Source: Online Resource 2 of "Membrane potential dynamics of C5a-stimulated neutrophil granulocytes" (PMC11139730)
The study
The authors isolate neutrophils from the bone marrow of healthy wild-type male C57BL/6J mice, keep them overnight in culture, and stimulate them with the chemoattractant C5a, with or without prior priming by TNFα. They measure production of reactive oxygen species, the actin cytoskeleton, migration and membrane potential.

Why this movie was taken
It is the TNFα-primed (20 ng/ml) condition of the chemotaxis assay; a companion movie shows unprimed cells. The neutrophils are embedded in a 3D collagen I matrix in a fibronectin-coated channel slide at 37 °C and exposed to a C5a gradient. The gradient runs along the vertical axis of the field; the text implies that C5a is higher towards the top. Single grey-scale transmitted-light view, no fluorescent marker. About 85% of the isolated cells are neutrophils. One image every 5 s for 30 min, starting after 10 min of incubation; the printed clock (min:s) runs from 10:00 to 40:00. Scale bar 50 µm.

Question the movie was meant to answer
How do TNFα-primed neutrophils move in a C5a gradient, in speed and direction, and does this change over time?

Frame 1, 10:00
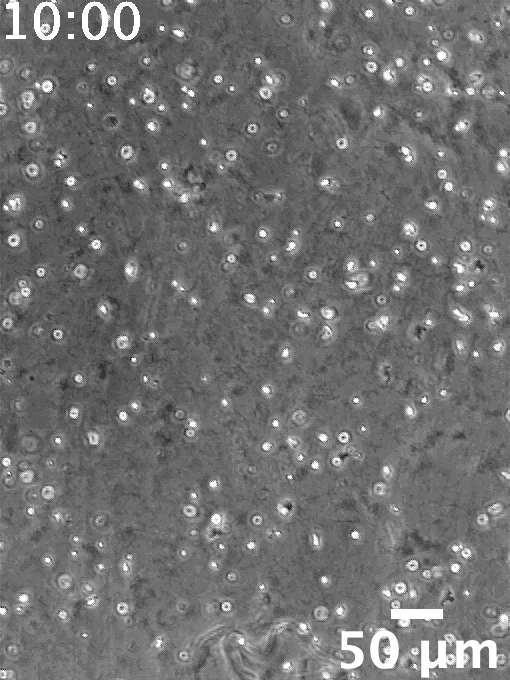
Mouse bone-marrow neutrophils, primed with TNFα, sit in a 3D collagen I mesh across which C5a diffuses, probably forming a gradient that rises toward the top. From other work, C5a binds the Gi-coupled receptor C5aR1. The side of the cell that sees more ligand then builds Rac-driven branched actin, while RhoA and myosin II contract the rear, so the cell squeezes amoeba-like through the pores with little need for integrin grip. TNFα priming readies neutrophils for a stronger oxidative burst and changes their adhesion and actin. The experiment asks whether primed cells still convert the gradient into fast, directed movement, and whether they sustain it.

After 10 min of incubation the population is mixed. Many cells are compact and round, roughly 7–10 µm across, as expected of unpolarised neutrophils. Others, especially in the close-up, are elongated or lobed, which suggests that some have already polarised, although touching neighbours can look similar. Cells at different depths, some as defocused rings, confirm a 3D population, and they are spread through the field without obvious accumulation toward the presumed C5a source. Shape alone cannot separate resting neutrophils from dying cells or the roughly 15% of other cell types, and one frame cannot show speed or direction.

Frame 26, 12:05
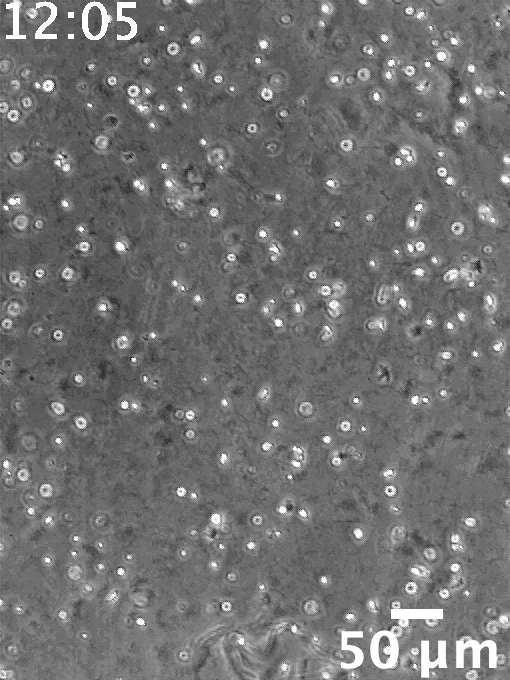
A subset of the primed neutrophils is already migrating, mostly toward the presumed C5a source, so TNFα has not blocked gradient sensing in these cells. Several single cells advance about 15–30 µm in two minutes, or 7–14 µm/min, and many of their paths also veer left. Immobile neighbours hold their positions, so this is not drift of the gel or stage. The paths vary: some cells climb and then nearly stop, while others go sideways or barely net any distance. Such stop-and-go is probably a leading edge losing and regaining dominance as the cell meets narrow pores. Some movers come in or out of focus, suggesting travel in depth that these speeds miss.

Many small, compact cells do not move; they may be unresponsive neutrophils, damaged cells or other marrow cells. Round shape was a poor guide to being unpolarised: several round cells migrated as far as elongated ones. Across all moving cells, about two-thirds of the moves rise and a similar share lean left, so the bias already belongs to the motile population, although single headings scatter widely around it.

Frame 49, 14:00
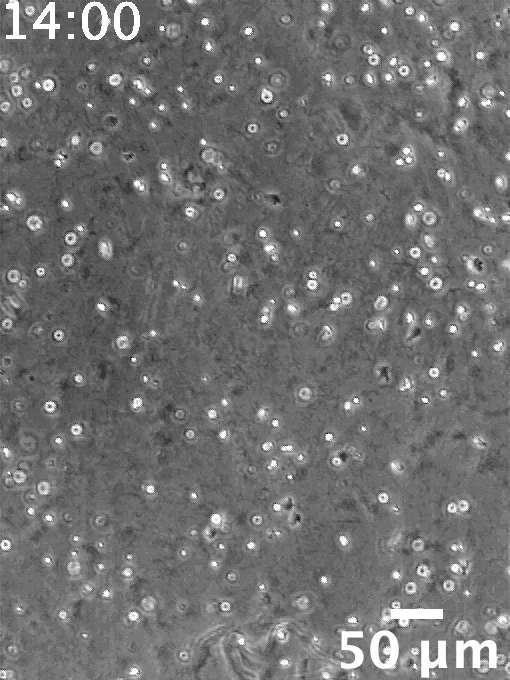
Primed neutrophils keep crawling through the collagen, still mostly toward the presumed C5a source: about two-thirds of the moves rise and about 60% go left, with single headings widely scattered around that bias. Two round cells near mid-field climb fairly steadily, about 15 and 20 µm in just under two minutes (8–10 µm/min). One of the fastest leaves an immobile neighbour and travels about 30 µm almost straight across the presumed gradient, roughly 16 µm/min. Another backtracks about 20 µm away from the source, so vigorous motility does not guarantee correct steering.

Several sideways movers again favour one side, perhaps because the real gradient is tilted or collagen pores guide them. One advances and then stalls beside a stationary cell; contact, a tight pore or loss of front–rear polarity could each explain the stop. Where C5a differs only slightly across a cell, random Rac-driven protrusions probably compete with the receptor signal. Many compact cells remain in place, and no clear accumulation has formed near the source.

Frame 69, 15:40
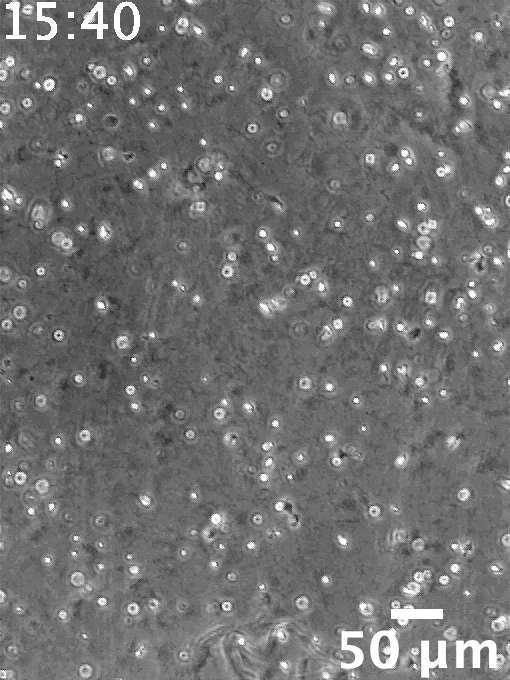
Motility persists at much the same pace, but steering stays loose. Near mid-field, one primed neutrophil leaves its immobile neighbour and crawls about 25 µm in 100 s (15 µm/min), diagonally toward the presumed C5a source. If it is the cell that stalled there earlier, the pause was reversible, which argues against lasting adhesion or loss of polarity. A round cell higher up climbs about 20 µm (12 µm/min), while another covers about 25 µm almost straight across the gradient.

At least three others travel about 13–19 µm away from the source at 8–11 µm/min, one after separating from its partner. Their speed shows that the actomyosin motor works; what they lack is orientation. Perhaps C5a is shallow or near receptor saturation here, or pores and neighbour signals such as LTB4 (known from other neutrophil work) compete with it.

Two touching round cells come to share one outline, probably by stacking in depth. Many compact cells still stay put.

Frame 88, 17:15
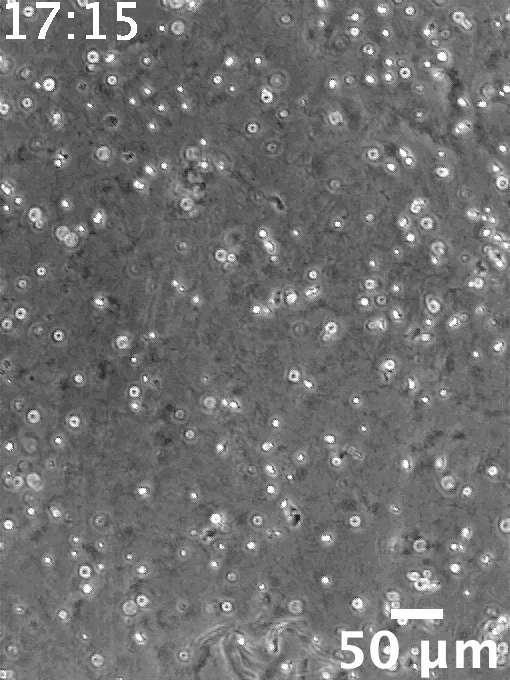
Primed neutrophils keep a similar speed, and their headings share a sideways bias rather than all pointing up the presumed C5a gradient. Two round cells climb about 18–20 µm obliquely toward the source (11–13 µm/min), a mid-field pair goes sideways, and two others descend obliquely by 21–23 µm, all veering to the same side. Immobile cells hold position, so the bias comes from active crawling; a tilted gradient or aligned collagen could cause it, but neither is visible.

The leading cell of the pair pauses for about 30 s before moving, while its follower starts sooner; the delay is probably repolarisation or a tight pore. Contacts are transient in some cells: one squarish outline resolves into two overlapping cells as one crawls about 17 µm off a stationary neighbour, so this is separation rather than division. Elsewhere a mover slides over an immobile cell, and two more cells come to overlap. No accumulation at the source has appeared.

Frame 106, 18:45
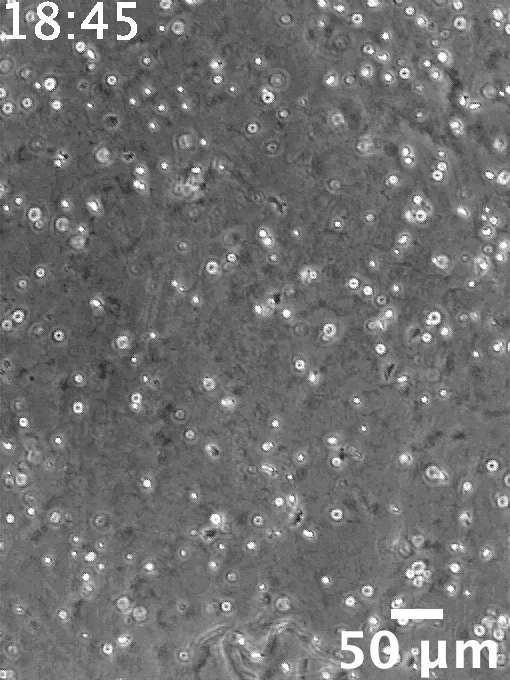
The primed neutrophils crawl on at unchanged speed, and neighbours exposed to nearly the same C5a still choose different directions. In one mid-field group, one cell climbs about 17 µm until it overlaps a stationary cell, while another just beside it descends about 16 µm (both about 11 µm/min). So the direction is probably set by each cell's own polarity, contacts or local pores as much as by the gradient.

A nearby round cell slides about 16 µm across the gradient. The sideways bias persists but is not universal: another cell climbs about 14 µm, leaning slightly the other way.

Movement comes in bursts. One cell barely moves for 30 s before crawling about 20 µm, mostly sideways. Another climbs about 18 µm, briefly becoming two-lobed and then round again, probably as actomyosin squeezes it through a pore. Three cells crowd together while another pair separates, so contacts keep changing. Many cells remain immobile, without build-up near the source.

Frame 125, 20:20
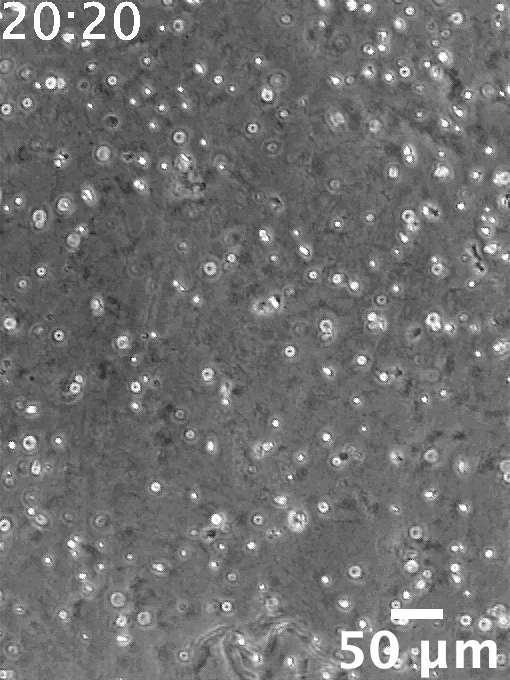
The primed neutrophils keep up their pace, and about 70% of the moves now rise toward the presumed C5a source, even though cells that were touching leave each other in different directions. Local steering is therefore scatter around a shared bias. Near mid-field, one neutrophil stays over an immobile neighbour for about 30–45 s, then climbs almost straight toward the source. It covers about 24 µm in all, at roughly 20 µm/min during the burst. Such a pause and release probably reflects renewed front–rear polarity or a pore giving way.

In the lower field, a two-lobed outline resolves into two cells, one climbing about 13 µm and the other descending about 20 µm. Two neighbours elsewhere both advance upward about 15 µm but diverge, one starting about 40 s late.

The sideways bias persists: a closely spaced pair travels 13–15 µm together, keeping its spacing, while two cells below it go about 18–21 µm to the same side, one descending. A shared cue such as a tilted gradient or aligned collagen fits. No build-up near the source is visible.

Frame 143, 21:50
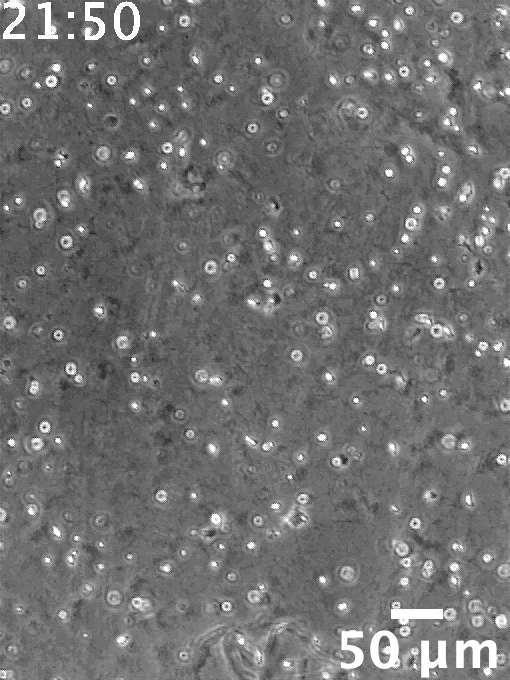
Among the neutrophils I could follow this time, more crawl toward the presumed C5a source than away from it, so gradient sensing still biases their movement. Three neighbours near one edge of the lower half climb about 20–23 µm in 90 s (13–15 µm/min), one obliquely, and a nearby cell climbs past a stationary neighbour at about 12 µm/min. Across the field another climbs obliquely about 23 µm. Such a local agreement suggests a shared cue, though a few cells are not a population measure.

Steering elsewhere stays loose. One cell descends about 15 µm, and another waits about a minute, then covers about 14 µm downward in 30 s until it overlaps a neighbour. Near the top, two cells climb obliquely toward each other, closing from about 37 to 14 µm, and a third goes sideways, so the earlier sideways bias is weaker here. The opposing paths fit collagen pores or neighbour signals, perhaps LTB4. No build-up near the source is visible.

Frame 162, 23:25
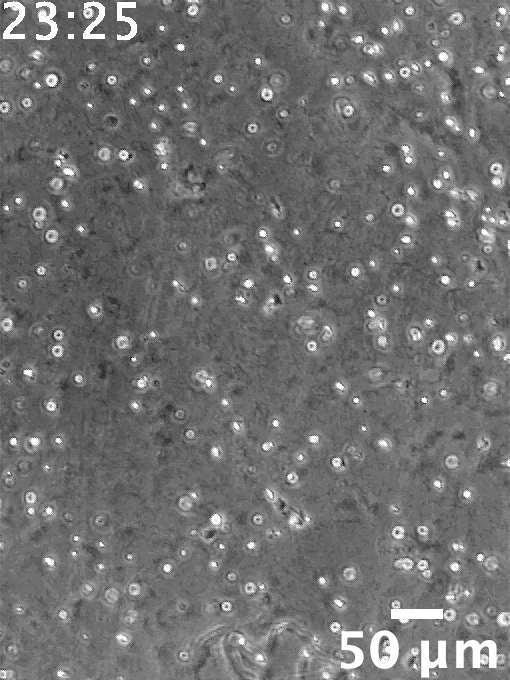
The primed neutrophils keep their speed, and about two-thirds of all moves still rise toward the presumed C5a source, yet neighbours near mid-field choose opposing headings, so the shared bias does not fix the path of any one cell. From one touching pair, one cell climbs obliquely about 22 µm (14 µm/min) until it joins a stationary group. Its partner barely shifts sideways but blurs progressively, so it is probably crawling in depth, motion that these speeds miss.

A nearby round cell climbs obliquely at a steady 11 µm/min, while a neighbour waits about 30 s and then descends obliquely about 14 µm. Two others descend about 17 and 21 µm, one of them from a loosening cluster, and another goes about 18 µm straight across the presumed gradient.

One cell climbs first and then turns sideways, so a heading can change without a long stop. Probably its Rac-driven front shifts to a newly dominant protrusion or more passable pore. Many compact cells stay put, without build-up near the source.

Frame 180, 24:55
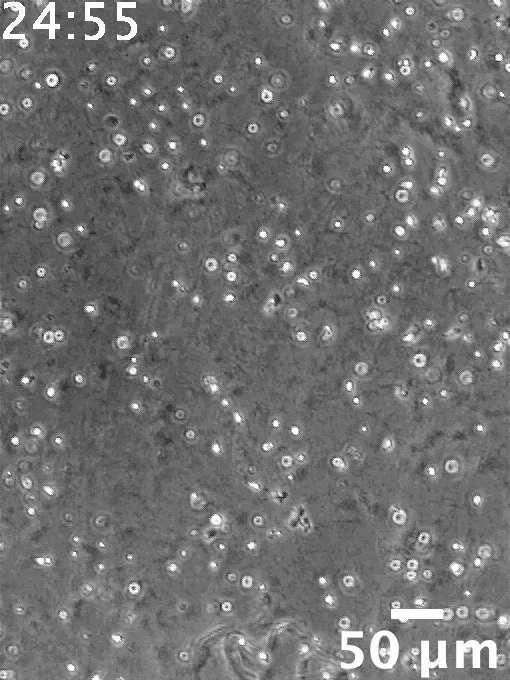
The primed neutrophils keep their pace, and a shared sideways bias is strong again. In the middle right of the field, five cells all veer left: one covers about 26 µm (17 µm/min), mostly across the presumed C5a gradient, and another about 15 µm, slowing in its second half. Two neighbours climb obliquely by 14–17 µm, while a round cell descends obliquely by about 21 µm at a steady pace. This spread makes a tilted gradient or aligned collagen more plausible than independent random choices, but proves neither. It is not universal: near the left edge, one cell waits about 30 s and then goes about 12 µm the other way.

One of the two climbing neighbours stays put at first, elongates as it sets off, then rounds up, probably as actomyosin squeezes it through a pore. Elsewhere, a cell crawls around a stationary neighbour from below it to beside it, so contact need not stop migration. No build-up near the source is visible.

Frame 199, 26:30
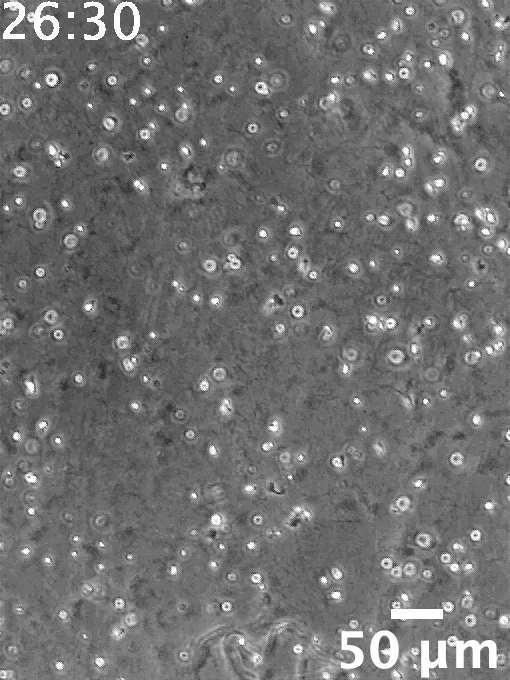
The primed neutrophils keep crawling at about 10–14 µm/min, and small local groups take their own headings within a field-wide bias: about two-thirds of the moves rise and nearly as many go left. Near mid-field, three neighbours strung out one below another all climb toward the presumed C5a source by about 15–20 µm without joining the leftward trend; the upper two lean right, and the lowest elongates as it passes a stationary cell. Less than 100 µm away, a round cell crawls steadily about 23 µm left, nearly straight across the gradient, and another goes about 18 µm up and left. A tilted gradient could explain the general lean but not this group, so local pores or neighbour signals probably contribute here.

Beside the sideways mover, one cell climbs about 17 µm; the cell below barely moves for 45 s, then follows it by about 13 µm. This could be a shared pore path or an LTB4-like relay, but timing alone cannot distinguish them. Two cells brush and part, and another descends about 13 µm while defocusing, probably also moving in depth. No build-up near the source is visible.

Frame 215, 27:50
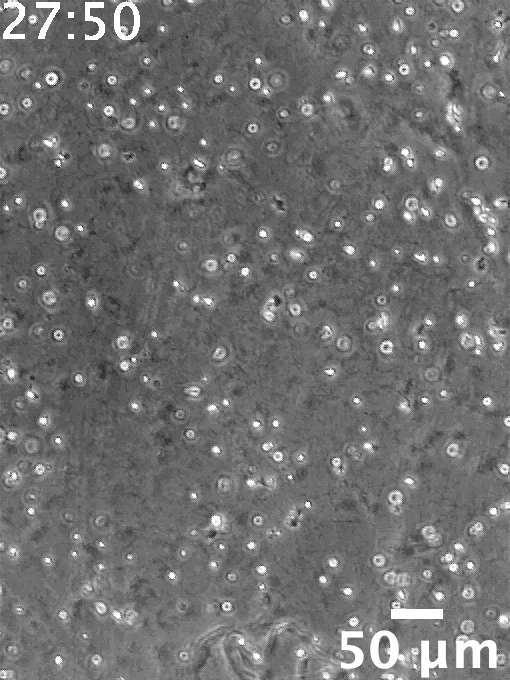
The primed neutrophils keep a similar pace, but touching neighbours now part with different headings, so the small-group agreement of the last interval was temporary. Near mid-field, one cell climbs about 20 µm toward the presumed C5a source while the cell beside it creeps about 12 µm sideways and slightly down. A second pair splits likewise, one climbing about 12 µm, the other going about 15 µm left. Near-identical C5a cannot easily explain this; each cell's existing front–rear polarity, or the pore it meets, probably decides.

The gradient may still bias the outcome. In the mid-right region, steady climbers cover about 18–21 µm (14–16 µm/min), sideways movers veer left, and I could follow none that clearly descended.

Two outlines resolve into an immobile cell and one crawling about 14–19 µm left, again separation rather than division. Another neutrophil climbs about 20 µm until it overlaps a neighbour. No build-up near the source is visible.

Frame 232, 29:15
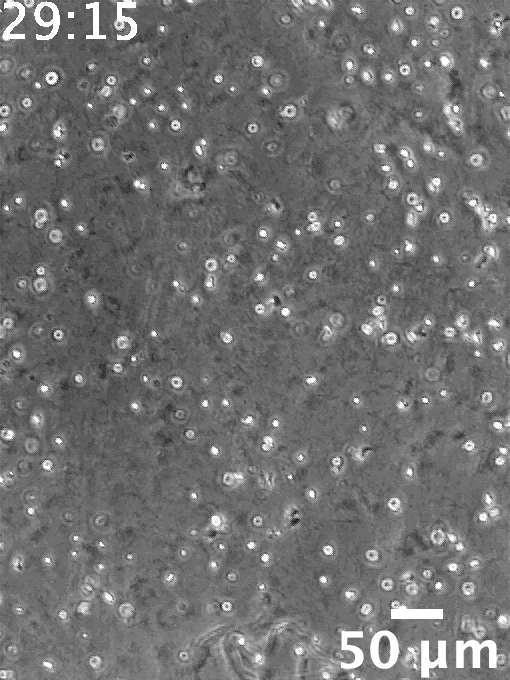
The primed neutrophils climb clearly in this interval, with about 70–75% of the moves rising toward the presumed C5a source, and the shared leftward lean persists as the weaker of the two biases. In the middle right, four well-separated cells each crawl about 13–18 µm obliquely up and left in 85 s (9–13 µm/min). Nearer mid-field another goes about 18 µm the same way, and one in the upper field climbs about 22 µm almost straight toward the source. Because these cells are not touching, a gradient or collagen cue acting over some distance explains the agreement better than contact does.

Exceptions persist. One cell goes about 20 µm left and slightly down, fast for 40 s and then almost halting; another goes about 17 µm right and then stops for 30–45 s. Such stalls probably mean a lost leading edge or a tight pore. One merged outline resolves into two cells that climb close together, leaning right. No build-up near the source is visible, nor any clear slowing of the moving cells.

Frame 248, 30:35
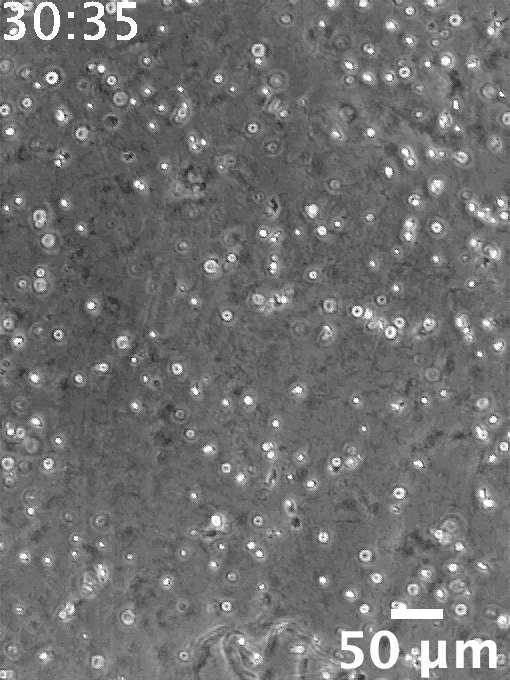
The primed neutrophils keep the same pace, and the shared leftward veer, usually combined with a climb toward the presumed C5a source, carries into this interval. Just right of mid-field, one cell climbs obliquely left about 20 µm past its neighbour (15 µm/min), and another covers about 18 µm the same way until it touches a stationary cell. A third crawls about 19 µm left, mostly across the gradient, and ends over an immobile neighbour. A cell higher up and another near the upper left match them, at 18–20 µm, so the cue is not confined to one cluster.

Some cells still do otherwise. One climbs about 21 µm almost straight up, one goes about 16 µm right, and another moves about 16 µm left and down, slowing after the first 25 s, probably as its front weakens or meets a tight pore.

Meetings with immobile cells might reflect LTB4 attraction, but other movers pass by, so chance contact suffices. No build-up near the source is visible.

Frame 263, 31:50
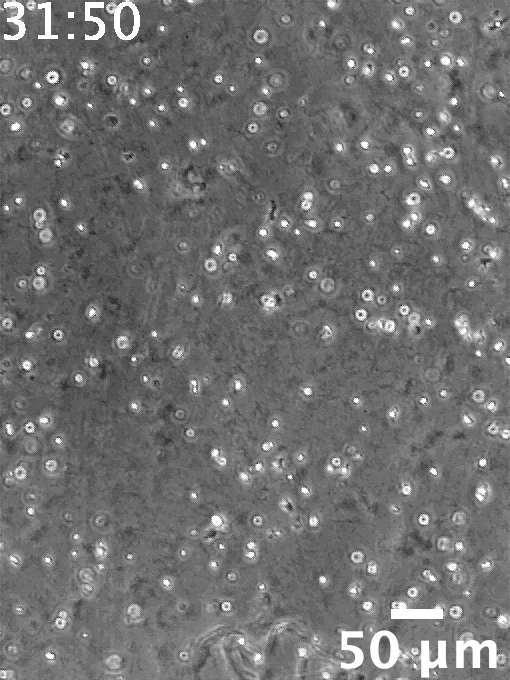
The primed neutrophils keep their pace, but the shared leftward veer loosens as touching neighbours again take separate headings. In the upper right, one outline opens into two cells that crawl apart, one about 13 µm left and the other about 10 µm right and up. Another cell lingers about 25 s over an immobile neighbour, then leaves about 14 µm to the left. Near-identical C5a with opposite outcomes again points to each cell's own polarity or its pore.

Climbing toward the presumed source continues. A cell crawling out of focus rises steadily by about 20 µm (16 µm/min), and one nearby goes about 18 µm up and right. Near the top, a round cell waits about 35 s beside a small neighbour, then climbs about 14 µm in 40 s, so its motor was intact and probably only its front had to re-form. Meanwhile two other neighbours descend about 13 µm each. No build-up near the source is visible.

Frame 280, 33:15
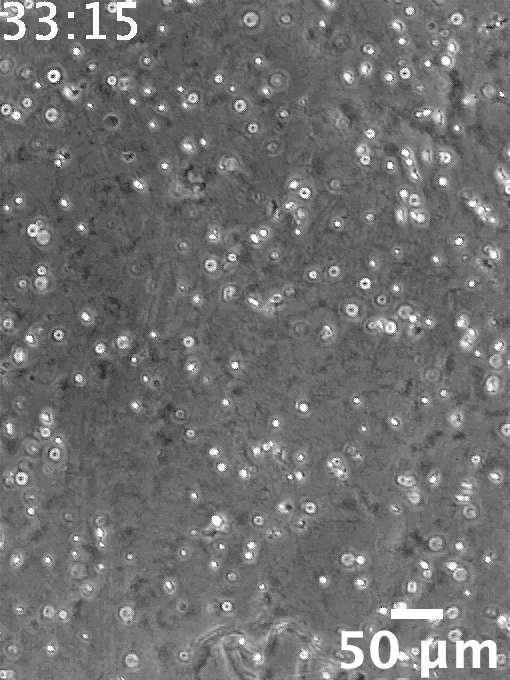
The primed neutrophils keep crawling at about 8–15 µm/min, and the climb toward the presumed C5a source persists without a common sideways heading. In the left-centre, several separated cells climb about 14–18 µm, two almost straight and two leaning right. Elsewhere a cell goes about 21 µm up and left until it meets a stationary neighbour, and another descends about 16 µm.

Encounters form and break. In the upper right, one cell crosses the gradient rightward by about 21 µm while another climbs leftward, closing from about 39 to 10 µm. Mutual attraction, perhaps through LTB4, or chance would fit. Conversely, two overlapping cells linger about 45 s, then both move upward while one veers left, and another pair separates sideways.

Near the top, one neutrophil climbs for about 30 s, slows, then turns left, probably as a lateral protrusion becomes its new front. No build-up near the source is visible.

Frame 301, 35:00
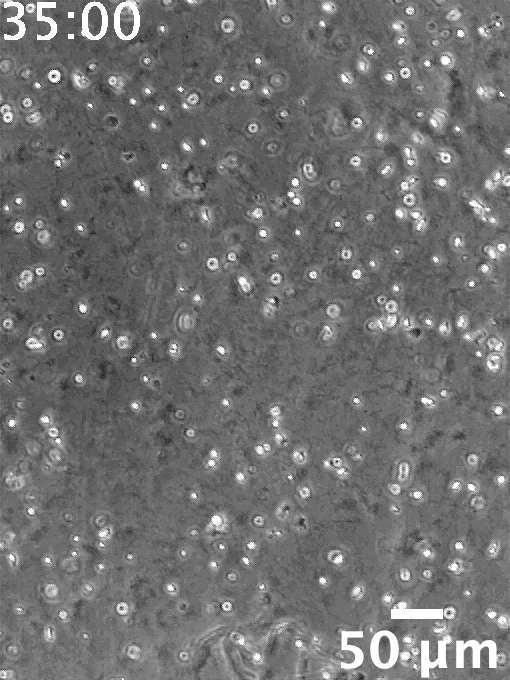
Twenty-five minutes into the recording, the primed neutrophils still crawl at about 10–15 µm/min, and climbers toward the presumed C5a source clearly outnumber descenders among the cells I could follow. Left of mid-field, two neighbours climb by about 20 and 23 µm, the second leaning left. In the mid-right region, one cell rises almost straight by about 22 µm and elongates late, while another climbs about 20 µm off a cluster. One of the few descents I could find is short, about 9 µm. So gradient sensing has probably not faded, although C5aR1 desensitisation, known from other work, might have been expected to weaken it.

Lateral steering still differs. Of two nearby round cells, one climbs rightward by about 20 µm; the other goes left, then turns upward, probably as its Rac-driven front reorients. Two more crawl left almost straight across the gradient, by about 18 and 26 µm. Many compact cells stay put, without build-up near the source.

